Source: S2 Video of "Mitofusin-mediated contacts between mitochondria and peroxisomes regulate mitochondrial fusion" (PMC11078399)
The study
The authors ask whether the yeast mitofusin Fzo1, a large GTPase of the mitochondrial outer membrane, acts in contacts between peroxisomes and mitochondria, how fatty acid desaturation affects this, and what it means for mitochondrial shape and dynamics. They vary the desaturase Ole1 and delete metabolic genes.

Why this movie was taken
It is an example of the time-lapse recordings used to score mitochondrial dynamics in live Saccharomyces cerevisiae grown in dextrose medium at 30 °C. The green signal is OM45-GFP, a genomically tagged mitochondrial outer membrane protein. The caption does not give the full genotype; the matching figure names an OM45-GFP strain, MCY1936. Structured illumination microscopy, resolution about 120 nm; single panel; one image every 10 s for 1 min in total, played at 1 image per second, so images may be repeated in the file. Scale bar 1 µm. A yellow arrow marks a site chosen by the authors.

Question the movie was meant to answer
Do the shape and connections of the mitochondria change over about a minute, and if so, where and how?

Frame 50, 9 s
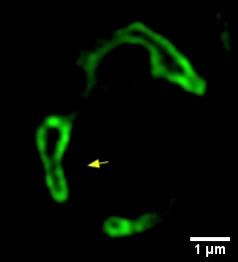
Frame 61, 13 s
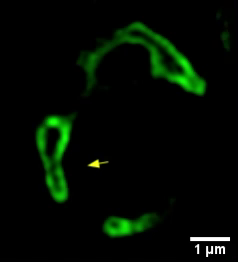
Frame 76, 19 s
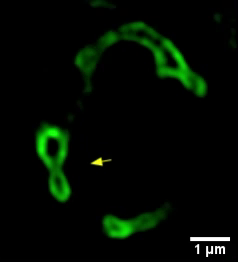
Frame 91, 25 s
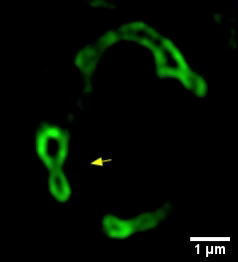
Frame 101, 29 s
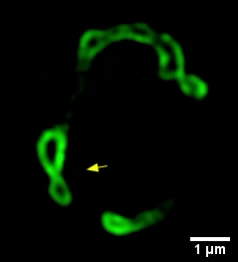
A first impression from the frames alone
Both pieces that separate stay in place while the larger partners move or reshape. Seen: the long tubule's tip stays within about 0.2 µm of one position from 0 s to the end, although the tubule behind it forks, loops, curls and retracts. The free lower end of the arrowed mitochondrion barely moves from 9 s onward, while the part above the waist shortens, rounds and then shifts away. Both apparent separations therefore leave a stationary small piece and a mobile larger one. Established: yeast mitochondria are anchored to the cortex by Num1-based contacts, and anchoring has been linked to efficient division. Inference: a fixed end may let tension build at the neck, so anchoring would decide where the cut falls and which piece is small. The notes treat motion after the cut as recoil but do not point out that both small pieces were already fixed.

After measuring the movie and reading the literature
Small fragments staying still: two events, nothing special
In a one-minute yeast movie one of two small broken-off pieces of mitochondrion stays nearly still after the break while the other drifts and fades, and parts of mitochondria that never break are just as still, so the movie cannot show that anchoring decides where mitochondria are cut.

What cannot be tested comes first: there is no marker for Num1, the ER or the cell edge, no mutant, no 3D data, and only two apparent separations in one cell. The idea that anchoring decides where a mitochondrion is cut is therefore untested by this movie.

The movie has six distinct images ten seconds apart. The description is partly right. Before separation the future small end is steady in 2 of 2 events, though for the arrowed one only from 10 s (SD 0.06 µm). After separation the small piece clearly moves less than its partner in 1 of 2: about 0.05 µm against 0.21 µm for the arrowed pair.

Several measurements weaken the contrast. The arrowed lower end shifted 0.76 µm in the first ten seconds, the largest step of any end measured, perhaps partly by leaving the plane. The larger piece also has a steady side (SD 0.03 µm), and so do the top of the long tubule and the lower edge of a mitochondrion that does not divide. The ring's shift is close to that of this uninvolved mitochondrion (0.13-0.20 µm). A field shift of 0.11-0.12 µm in the last step, if real, would remove the contrast altogether. The tip fragment, once separate, moves 0.17 µm and loses half its signal, so it may be leaving focus.

Some measurements speak the other way: the small arrowed piece did move least after the cut, and not all ends in the field are still.

In the other movie an incidental separation goes against the finding: the smaller lump moves 0.43-0.48 µm, with the caution that its full extent is unclear. In S6A a small ring stays in place, but so does nearly everything around it.

The simplest reading is that mitochondria along the presumed cell edge hold position, whether by tethering or confinement, and change mainly at free or neck-facing ends. Stationary Num1 foci are established. That tethering creates tension which helps division is already a published and disputed model; an allele that keeps the cortical tether but loses the ER contact divides as poorly as the deletion. In 509 wild-type events cuts were spread evenly along branches, which does not favour cuts near fixed ends.

The source paper counts fission events but does not measure motion of the pieces, and its figure crops out the long tubule. The strain is ole1Δ with CYC-OLE1. What remains open in print, as far as I searched, is whether the smaller product is preferentially the anchored one. This movie gives that little support.

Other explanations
1. Anchors at the two small ends hold them, let tension build at the neck and set the cut (the reader's inference): about 10%. For: both ends are steady just before separation, and the tension model is in print. Against: the arrowed end shifted 0.76 µm at 0-10 s; non-dividing edges are equally still; in S1 the smaller lump moves; 509 wild-type fissions were evenly spread along branches; Num1ΔFFAT keeps the cortical tether yet divides as poorly as num1Δ. Not tested: any anchor.
2. Size and geometry, about 10%. A short end piece has little length to reshape, a long one has more freedom. For: larger pieces change mainly in shape. Against: a small free piece should diffuse more, not less (inference).
3. Focus or plane effect, about 10% overall and about 30% for the tip event alone. For: signal halves in 10 s, blacks are clipped, no z-series described in the passages read. Against: the tubule visibly curls back and withdraws.
Field drift: 0.03 µm or less until the last step, unresolved at 0.11-0.12 µm in the last. Bleaching: unlikely, the arrowed pair keeps its signal.

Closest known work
Nearest: PMC12033498 (opened), a review. Same: Num1/Mdm36 foci stably tether mitochondria, with an example of a tubule tip held at the cortex for ten minutes; tethering against Myo2 pull is proposed to make tension that promotes division, with num1Δ halving division and contrary data given. Left as new: only whether the smaller product is preferentially the anchored one, which the parts read do not address.
PMC11883241 (opened): Num1 foci mostly stationary; Num1ΔFFAT separates tethering from division. 
PMC10703421 (opened): 509 wild-type fissions evenly spread along branches; bias only near protein aggregates. No anchor positions. 
PMC3654481 (opened): tips at ER contact division sites separate within 15-60 s; concerns ERMES/Gem1, not anchors. 
PMC5766657 (opened): review of Num1, Mfb1, Mmr1 tethers. 
PMC12778047 (opened): tension and friction view of membrane fission. 
PMC4742906 (abstract only): Mfb1 anchors mitochondria at the mother tip independently of Num1, so stillness would not point to Num1 alone.

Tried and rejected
Splitting the arrowed mitochondrion at its row of minimum signal: rejected, as in image 3 it picked the lower ring's dark centre; end positions and filled-shape centroids were used. First drift estimate was cut off by the print limit and rerun with a known-shift control. S1 pieces merge and split with threshold, so the neck event was checked at four thresholds. S6A was judged only by eye. The searches did not return the primary Num1/Mdm36 division papers; they are cited through the review.

